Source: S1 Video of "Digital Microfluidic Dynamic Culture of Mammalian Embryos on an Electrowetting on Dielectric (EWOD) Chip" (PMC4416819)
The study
The authors built a chip that drives small droplets by switching voltage between electrodes (electrowetting on dielectric, EWOD). They culture single ICR mouse embryos, collected at the two-cell stage, in droplets that are moved (dynamic culture) or left still (static culture).

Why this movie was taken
It illustrates dynamic culture on the chip. One embryo is placed in 1 µl of medium covered by 4 µl of mineral oil, between two plates 260 µm apart. Control electrodes are 0.75 mm × 1.5 mm; the applied AC potential in the study is about 60 to 68.5 V RMS at 500 Hz. The images are transmitted-light microscopy with no fluorescent marker. No clock, scale bar or labels are visible in the first and last frames. Those two frames show different views, so the file may contain more than one shot or a shifted field; this, the embryo stage and the playback speed are not stated.

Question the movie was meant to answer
What happens to the droplet and to the embryo inside it, in position and motion, while the chip is operated?

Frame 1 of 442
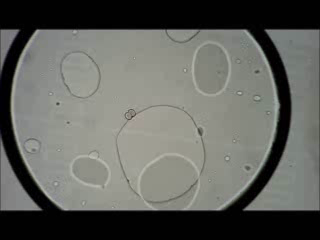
The system is a single mouse embryo in a microlitre of medium, squeezed between two plates and jacketed in mineral oil. The embryo cannot swim: at cleavage stages it has no motile apparatus, and the zona pellucida encloses its blastomeres. Any travel must therefore come from the fluid around it. Energising an electrode lowers the effective contact angle on that side, so the droplet is drawn over it, and the internal flow should drag or roll the embryo along. That stirring could refresh nutrients and disperse waste at the embryo's surface, at the cost of some shear; the movie tests only the motion.

At the start the droplet looks at rest, its thick dark meniscus smoothly curved, though one frame cannot show whether voltage is on. A 1 µl disc in a 260 µm gap should be about 2.2 mm across, which makes the small two-lobed body near the centre roughly 80–90 µm long. That suits a two-cell embryo, with each lobe a blastomere, but no zona is resolved and paired oil droplets remain possible. The larger smooth ovals, some overlapping, are probably oil trapped against the two plates, and the scattered specks oil droplets or debris. Whether the two-lobed body moves with the medium or stays with the oil outline it touches will help identify it.

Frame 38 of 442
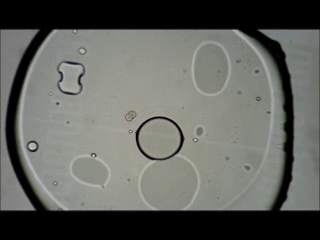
The medium is now being pulled toward one side, most likely because the electrodes there were energised, yet the embryo has hardly moved. After a still period, the response begins abruptly: the far meniscus flattens, turns scalloped and advances, while the opposite edge follows inward. The scallops probably trace the electrode edges. A bright contour lags behind the advancing front, suggesting that the contact line on the unpowered plate is slow to move.

Oil on the two plates behaves differently. The dark-outlined patches bead into compact, steep-sided drops, one pinched like an hourglass, probably because medium now wets the powered plate better and undercuts the oil there. The pale-rimmed ovals stay unchanged, presumably on the other plate.

The oil edge retracts from the two-lobed body, which keeps its size and paired form. That weakens the oil-droplet alternative and favours two blastomeres. The embryo shifts by only a small fraction of its length, so it may rest on a plate or in slow flow; appreciable drag or rolling is not yet seen.

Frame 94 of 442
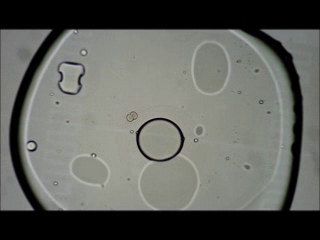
The droplet has gone from a quick pull to a slow creep, and the embryo is beginning to follow and to turn. The leading meniscus makes most of its advance early, then nearly stalls, while the trailing edge draws in gradually. The bright inner contour first falls further behind the front and later catches up, which supports a slower contact line on the unpowered plate. A cusp in the front has pinched off a tiny oil droplet that stays put as the medium moves past, probably at a surface pinning site.

The embryo drifts the same way by about a tenth of its length, far less than the meniscus moves. A small oil droplet beside it shifts by a similar amount, whereas the pale ovals stay fixed. This suggests that weak flow carries the embryo and that it is not stuck to a plate. The line joining its two blastomeres swings steadily by roughly 10°, so the creeping medium already exerts a small torque, probably because flow is slower near a plate. The blastomeres keep their shape, with no visible deformation. At this pace the droplet's interior is probably only gently stirred.

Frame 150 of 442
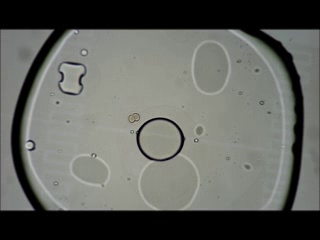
The embryo goes on turning as it drifts, at about the same rate as before, so the torque from the droplet's slow creep is sustained. It moves with the medium by about a fifth of its length, edging toward the pinned central oil drop, while the line joining its two blastomeres swings in the same sense by roughly another 10°. The adjacent oil droplet barely moves, so it is probably held by a plate and is a poor flow tracer. A velocity gradient near a plate or the oil drop would turn a loose embryo passively. The blastomeres keep their size and outline, so nothing suggests deformation or division.

The meniscus is settling: the trailing edge creeps inward, the front barely advances, and the inner contour keeps catching up, most clearly at one corner, consistent with the slower contact line relaxing. An oil droplet at the trailing edge shifts outward as the edge comes in, overlapping the meniscus; capillary attraction may be drawing it toward the surrounding oil, but merging is not seen.

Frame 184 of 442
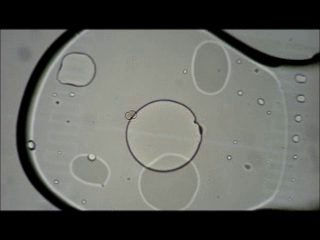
After a quiet hold, the medium surges outward again, most likely because voltage moved from the electrode beneath it to the next one. The front leaves view as a broad tongue, its flank bending concave while the trailing edge is drawn in. It leaves oil droplets spaced like the former scallops, suggesting that electrode edges pinned the oil. The bright contour barely advances, again fitting a lagging contact line on the other plate.

The steep-sided oil drops abruptly spread and their outlines thin, the reverse of their earlier beading. This supports electrowetting having squeezed them and now being released. The hourglass drop rounds up, apparently absorbing a small neighbour and shedding another.

The embryo moves about a third of its length against the medium's advance, as the central oil drop's rim expands to overlap it. Local displacement by the oil probably outweighs the bulk flow here; direct contact is uncertain. Its two blastomeres remain paired, with no obvious deformation.

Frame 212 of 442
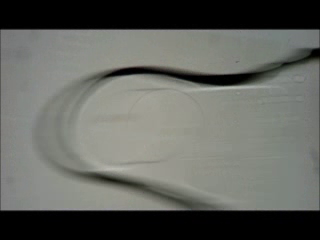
The medium keeps draining toward the new electrode, but the embryo lags behind it. The droplet's rear rounds into a narrowing tail as the trailing edge sweeps inward by several embryo lengths, slowly at first and then faster. The embryo moves only a fraction of a length the same way, mostly late. It remains beside the central oil drop, whose rim now overlaps it, and its two blastomeres become harder to separate, perhaps because it is seen through oil or has changed depth. Flow near a plate, or contact with the oil, probably holds it back.

As the edge reaches them, the pale-rimmed ovals open one by one into the surrounding oil, joining the bright contour. This supports both being oil–medium contact lines on the same plate. The edge also swallows the former hourglass drop, now flattened, and small oil drops near the rear.

The final streaks are probably not transport: plate-held oil droplets and the embryo smear by similar lengths, suggesting the chip or view was shifted.

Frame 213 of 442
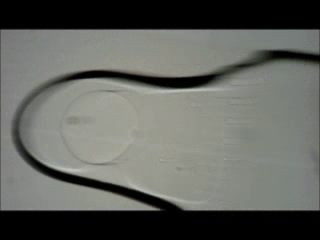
The embryo and its droplet show no resolvable biological or fluid response in this single-frame step; the field of view is moving over them. The trailing meniscus, the bends along the droplet's flank, the central oil drop and the embryo all shift together by about the same distance, opposite to the medium's earlier advance. Electrowetting would not carry a plate-held oil drop and the meniscus as one rigid unit, so this strengthens the earlier reading that the chip or microscope was moved, probably to follow the droplet.

What matters is the preserved arrangement. The embryo still lies just inside the oil drop's outline, on the side facing the tail, so it has neither been swept onward nor left behind in the surrounding oil. The view cannot show whether it touches the oil or sits above or below it. Its blastomeres are blurred by the shift, so the elongated, single-looking shape is not evidence of stretching, rotation or division.

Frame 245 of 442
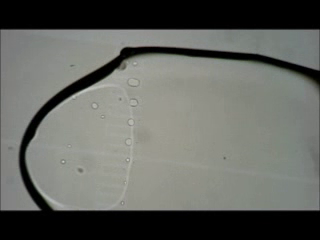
The retreating tail now sends the embryo along the flank toward the electrode boundary. Before contact, the two lobes are distinct again, confirming that the earlier elongation was motion blur. The central oil drop opens into the surrounding oil as the trailing edge reaches it, and the embryo shifts inward and toward the flank, then disappears against the dark meniscus near frame 229. By about frame 238 a bump of similar size bulges from the flank's inner edge, slides along it and emerges at the corner beside the row of oil droplets. This is most likely the embryo, although about nine frames of its path are hidden. If so, it has travelled roughly 12–13 of its lengths past the plate-held droplets, while the tip of the tail retreats only about eight. The tail therefore does not merely push it: outflow along the flank, perhaps with capillary force, probably carries it faster than the edge itself.

A second, haloed body keeps its position relative to the plate-held droplets until the meniscus overruns it, so it was stuck rather than carried. The tail retracts fast, then slows and broadens, probably as capillary pressure relaxes. The corner and bright contour stay pinned near the electrode boundary. Embryo viability cannot be judged here.

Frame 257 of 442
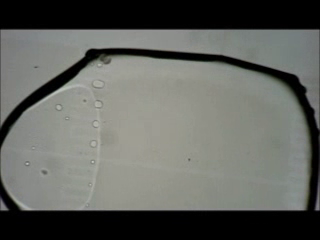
The embryo now crosses the old electrode boundary and rejoins the main body of medium. The view slides to follow, but relative to the plate-held oil droplets the embryo goes from the tail side of the small droplet by the corner to its far side, about one and a half of its own lengths. It moves fastest at first, then slows while hugging the flank meniscus. Its two lobes separate from the dark edge again, supporting the earlier identification of this body as the embryo and placing it on the medium side of the interface.

Medium draining from the tail probably pushes it through: the trailing edge keeps moving inward, overrunning a small oil droplet and straightening the flank. The corner and bright contour barely shift, and the newly visible front, scalloped again, holds still, probably pinned at the far electrode edge. The embryo's position therefore changes mainly as the tail catches up, after the front has stopped. Its paired outline persists, with no visible deformation; any rolling is unresolved.

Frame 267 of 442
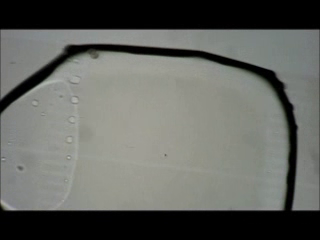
The embryo keeps gliding forward along the flank although the droplet's front is no longer advancing, so it is still being carried by flow inside the medium. The view jogs backward again, but judged against the plate-held oil droplets, the embryo gains about one of its own lengths at a fairly steady pace. It stays against the flank meniscus throughout, as though the interface guides it. The shallower medium there, or a capillary interaction, may keep it from entering the middle of the droplet.

The front, the corner and the bright contour barely change relative to the oil droplets, while the flank behind the corner straightens slightly inward. That favours medium draining slowly from the tail, with residual circulation along the meniscus as an alternative. A central speck moves with the plate-held oil, so it is probably stuck and does not report flow. The embryo's compact, two-lobed outline persists; any rolling remains unresolved.

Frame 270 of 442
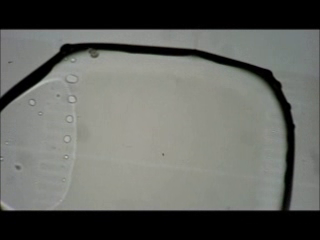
The embryo is still being carried slowly forward along the flank, in medium whose boundary is practically at rest. Measured against the plate-held oil droplets, it gains about a quarter to a third of its length in small, even steps. The central speck and the bright contour stay in register with those droplets, so only the embryo clearly travels; the view itself is drifting backward. The front makes no resolvable advance, which again suggests residual flow, probably medium draining from the tail or circulating along the interface, rather than a new electrode pull.

The embryo neither snaps onto the meniscus nor leaves it, so capillary attraction, if present, is not visibly drawing it across the interface. As the blur clears, one lobe looks smaller and partly merges with the dark meniscus. Optical overlap probably explains this unequal appearance, so it is no evidence of unequal blastomeres, rolling or deformation.

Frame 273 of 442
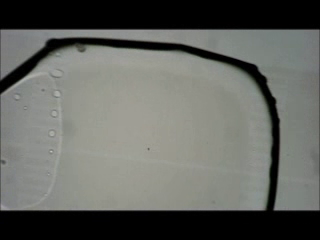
The embryo keeps creeping along the flank meniscus inside a droplet that is otherwise close to rest. Most of the apparent motion comes from the view sliding over the chip: the plate-held oil droplets, bright contour, corner and front all shift together. Relative to those droplets, the embryo gains only about an eighth of its length toward the front, roughly half its earlier pace, although blur puts this near the limit of what can be resolved.

The stationary front again argues against a fresh electrode pull, so weak residual flow probably carries the embryo. Drainage from the tail and circulation along the interface cannot be told apart here. The embryo neither crosses the meniscus nor moves into the middle of the medium. Its two lobes are recognisable once the motion blur clears, with no clear turn or deformation, and this slow glide probably imposes little shear.

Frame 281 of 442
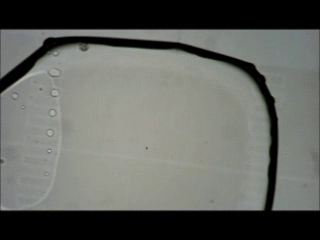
The embryo is still being carried passively along the flank meniscus, by a flow that stays weaker than it was just after the embryo rejoined the main body of medium. Judged against the plate-held oil droplets, it gains about two fifths of its length toward the front. Per frame, that is similar to the interval just before and roughly half the pace before frame 270, as expected if a relaxing tail, now out of view, is the main driver, although weakening circulation would look similar. The front, the corner and the bright contour stay fixed relative to the droplets, so no new electrode pull is evident.

Sharper focus reveals faint, regular teeth beneath the bright contour and near the front. Their spacing resembles that of the row of oil droplets, which supports comb-like electrode edges shaping the scallops and trapping oil. The embryo remains compact and two-lobed just inside the meniscus, with no clear roll, deformation or division.

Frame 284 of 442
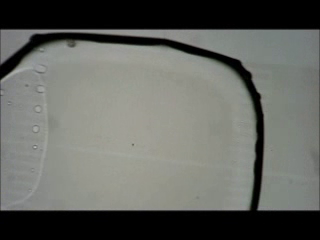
The embryo barely advances in this interval, and the droplet holding it is at rest. Nearly all the apparent motion is the view sliding over the chip: the plate-held oil droplets, the central speck, the corner and the scalloped front shift together by the same amount, so no new electrode pull is evident. Against those fixed landmarks the embryo gains only about a sixth of its length toward the front. That is close to the limit of what can be measured, but it fits the slow glide of the preceding intervals and is too small to show whether the flow is still fading.

The embryo keeps the same narrow separation from the flank meniscus, so it is neither being pulled across the interface nor released into the middle of the medium. Its outline is compact and partly lost against the dark edge, with no clear roll or deformation. Residual flow is probably still nudging it, with little stirring of the medium around it.

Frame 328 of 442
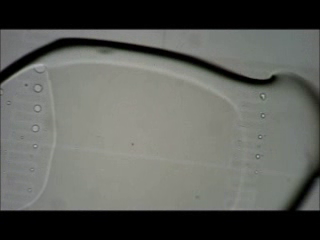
The medium is now pulled forward again, probably by a newly energised electrode, and the embryo is swept along after nearly running out of residual flow. Until about frame 323 the front stays pinned and the embryo glides a little under one of its own lengths past the plate-held oil droplets, slowing as it goes, so the flow was indeed fading. The bright contour on the tail side creeps forward by a similar distance; oil slowly advancing along one plate may therefore have displaced the medium carrying it.

From frame 324 the front surges onto what is probably the next electrode, leaving a row of oil droplets where its scallops were. The flank bends inward, and a bright contour lags behind the front, again consistent with a slower contact line on the other plate. In these few frames the embryo moves about two lengths forward, still near the flank. Unlike in the first large surge, it travels with the medium, perhaps because no oil drop obstructs it. Its smeared outline is probably motion blur, so rolling and deformation cannot be judged.

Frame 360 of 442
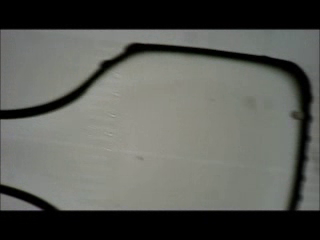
The surge carries the embryo across the boundary to the droplet's leading edge, the longest ride so far. Its smeared body can be followed along the flank to about frame 332, is lost against the dark meniscus at the inward bend, and a body of its size reappears just beyond the corner by frames 337–340. That body then leaves view, and one reappears against the front, well away from the flank. If all are the embryo, it has travelled nearly thirty of its lengths past the plate-held oil droplets, about two thirds of them by frame 340. This is bulk transport by medium rushing onto what is probably the energised electrode, not the slow glide seen before.

The front now stands almost straight and finely scalloped beside comb-like teeth, so the medium has probably filled that electrode and become pinned at its far edge. Behind it, the flank sweeps inward and the opposite meniscus closes in, narrowing the tail into a neck as medium drains forward. A bump on the flank stays fixed at the boundary, probably pinned there.

The embryo partly overlaps the dark front, so flow may have carried it until the interface stopped it. Its lobes, rolling and any deformation cannot be judged.

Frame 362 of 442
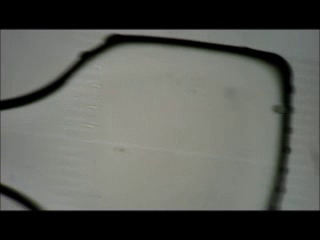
The embryo is holding its place at the droplet's leading edge, with no new electrode pull over these two frames. Nearly all the apparent motion is the view sliding over the chip: the straight, scalloped front, the corner, the pinned flank bump, the central speck and the comb-like teeth shift together by about the same amount. The front therefore stays pinned, probably at the far electrode edge, and the flank shows no resolvable further retreat.

Against those landmarks the embryo moves by no more than about a fifth of its length, mostly along the front, which is near the limit of what can be measured. It still overlaps the dark meniscus by a similar amount, neither crossing it nor drifting back into the medium. The fast inflow that carried it here has thus probably died down locally, leaving it resting against the interface, though adhesion to a plate would look the same. Its lobes remain unresolved.

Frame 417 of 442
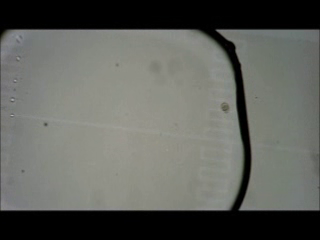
The embryo leaves the meniscus, drifts and begins to roll inside a droplet that is rounding up. Judged against plate-held marks, it travels about two and a half of its lengths, obliquely forward and along the front, fast at first and then barely moving. The front bulges forward past the comb-like teeth, which now lie within the medium. Its face smooths and its scallops survive only toward the corner, supporting electrode edges as their source. The corner rounds and the necked tail opens out. Surface tension is probably pulling the medium toward a disc, perhaps with the voltage removed, though continued drainage from the tail could also push the front out.

The front outruns the embryo, opening a gap of somewhat more than half an embryo length. The embryo was therefore neither permanently stuck to a plate nor captured by the interface. As focus sharpens it looks round, most simply because one blastomere lies over the other. From about frame 400 a crescent of a second lobe appears at its edge on the side along which it drifts, so the body lengthens slightly. Passive rolling fits this better than division, because two lobes were present earlier.

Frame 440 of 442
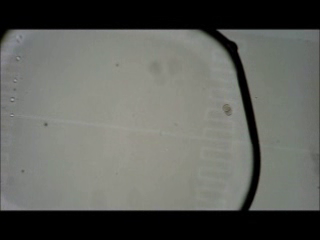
The embryo goes on tipping as it drifts, and its paired structure returns. It starts nearly round, with only a crescent of the second lobe showing, and that lobe emerges further from beneath the first, on the side nearer the bulging part of the front, until both lie partly side by side. This supports overlapping blastomeres as the reason it looked round. The lobes emerge by continuous uncovering, with no cleavage furrow seen, and two were visible earlier, so passive rolling, probably by shear near a plate, is far likelier than division.

The field is still, so the motion is real: the embryo moves about a fifth of its length, forward and slightly along the front, while the fastest part of the meniscus creeps about three quarters of a length at a fairly steady pace. The gap between them widens, again showing no capture. The front pivots about a knot that barely moves, probably a pinned contact line, while a smaller bump beside it smooths out. Slow capillary relaxation probably drives this, though continued inflow from the tail remains possible.

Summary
The embryo is passive cargo. Voltage applied to an electrode probably draws the medium over it, and the resulting flow, meniscus and trapped oil decide whether the embryo moves. Times are frame numbers because the playback speed is unknown.

At frame 1 the two-lobed body, probably a two-cell embryo, sits in a resting droplet. From about frame 25 the medium is pulled to one side and then creeps, while the embryo drifts by a fraction of its length and turns steadily, by about 20° between frames 38 and 150. A larger surge begins near frame 176, and by frame 212 the embryo lags beside an oil drop as the droplet's tail narrows. Around frames 213–257 it is probably carried along the flank and across the electrode boundary, more than a dozen of its lengths and faster than the tail itself, although about nine frames of the path are hidden. It then glides along the flank more and more slowly until a new surge at frame 324. By frame 360 it appears to have been carried nearly thirty lengths to the next front. It later leaves that meniscus and rolls while the droplet rounds up (frames 362–440). The surges fit electrode switching, but the voltage is never shown.

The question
The movie answers this partly. The droplet clearly deforms and advances stepwise: its front pins, surges onto a new region and pins again, leaving oil droplets along the boundary at the larger steps (frames 25, 176, 324). The embryo is transported too, but not in step with the droplet. It lags early (frames 25–212), moves as the tail retracts (213–257), glides under residual flow (257–323), and probably rides the later surge (324–360). It ends inside the medium, with a gap between it and the front (440).

Camera shifts, blur and gaps in tracking leave its full path uncertain. Without a voltage record, clock or static control, the movie cannot link each motion to switching, measure speed or shear, or show any developmental benefit. In another system, gentle dynamic microfluidic culture improved mouse and bovine embryo development (PMC11674278), but nothing here tests that.

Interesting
1. The embryo turns passively twice: slowly in the plane before the first large surge, and later by rolling, which uncovers a second lobe between about frames 400 and 440 without a visible furrow. Turning could expose different blastomere surfaces to fresh medium. I am fairly confident of the turns, but their benefit is a guess. High-speed imaging with tracer beads and an oxygen sensor, in moved and still droplets, would test it.

2. The embryo repeatedly lies near oil or the meniscus (frames 212, 245–284, 360). This could bring it closer to oil-borne toxins, or mean shear differs there from mid-droplet. Its proximity is clear at most of these times; contact is not. Side-view or confocal imaging with dyed oil would locate it, and embryos kept near or away from the interface could be compared for stress markers and blastocyst rate.

3. The paired form reappears after both large surges, with no obvious lasting deformation. An intact zona or blastomere adhesion could keep the pair together, but no zona is resolved. I am moderately confident of persistence, not of viability. Higher-resolution imaging, with zona-free and low-calcium comparisons, followed by culture, would test this.

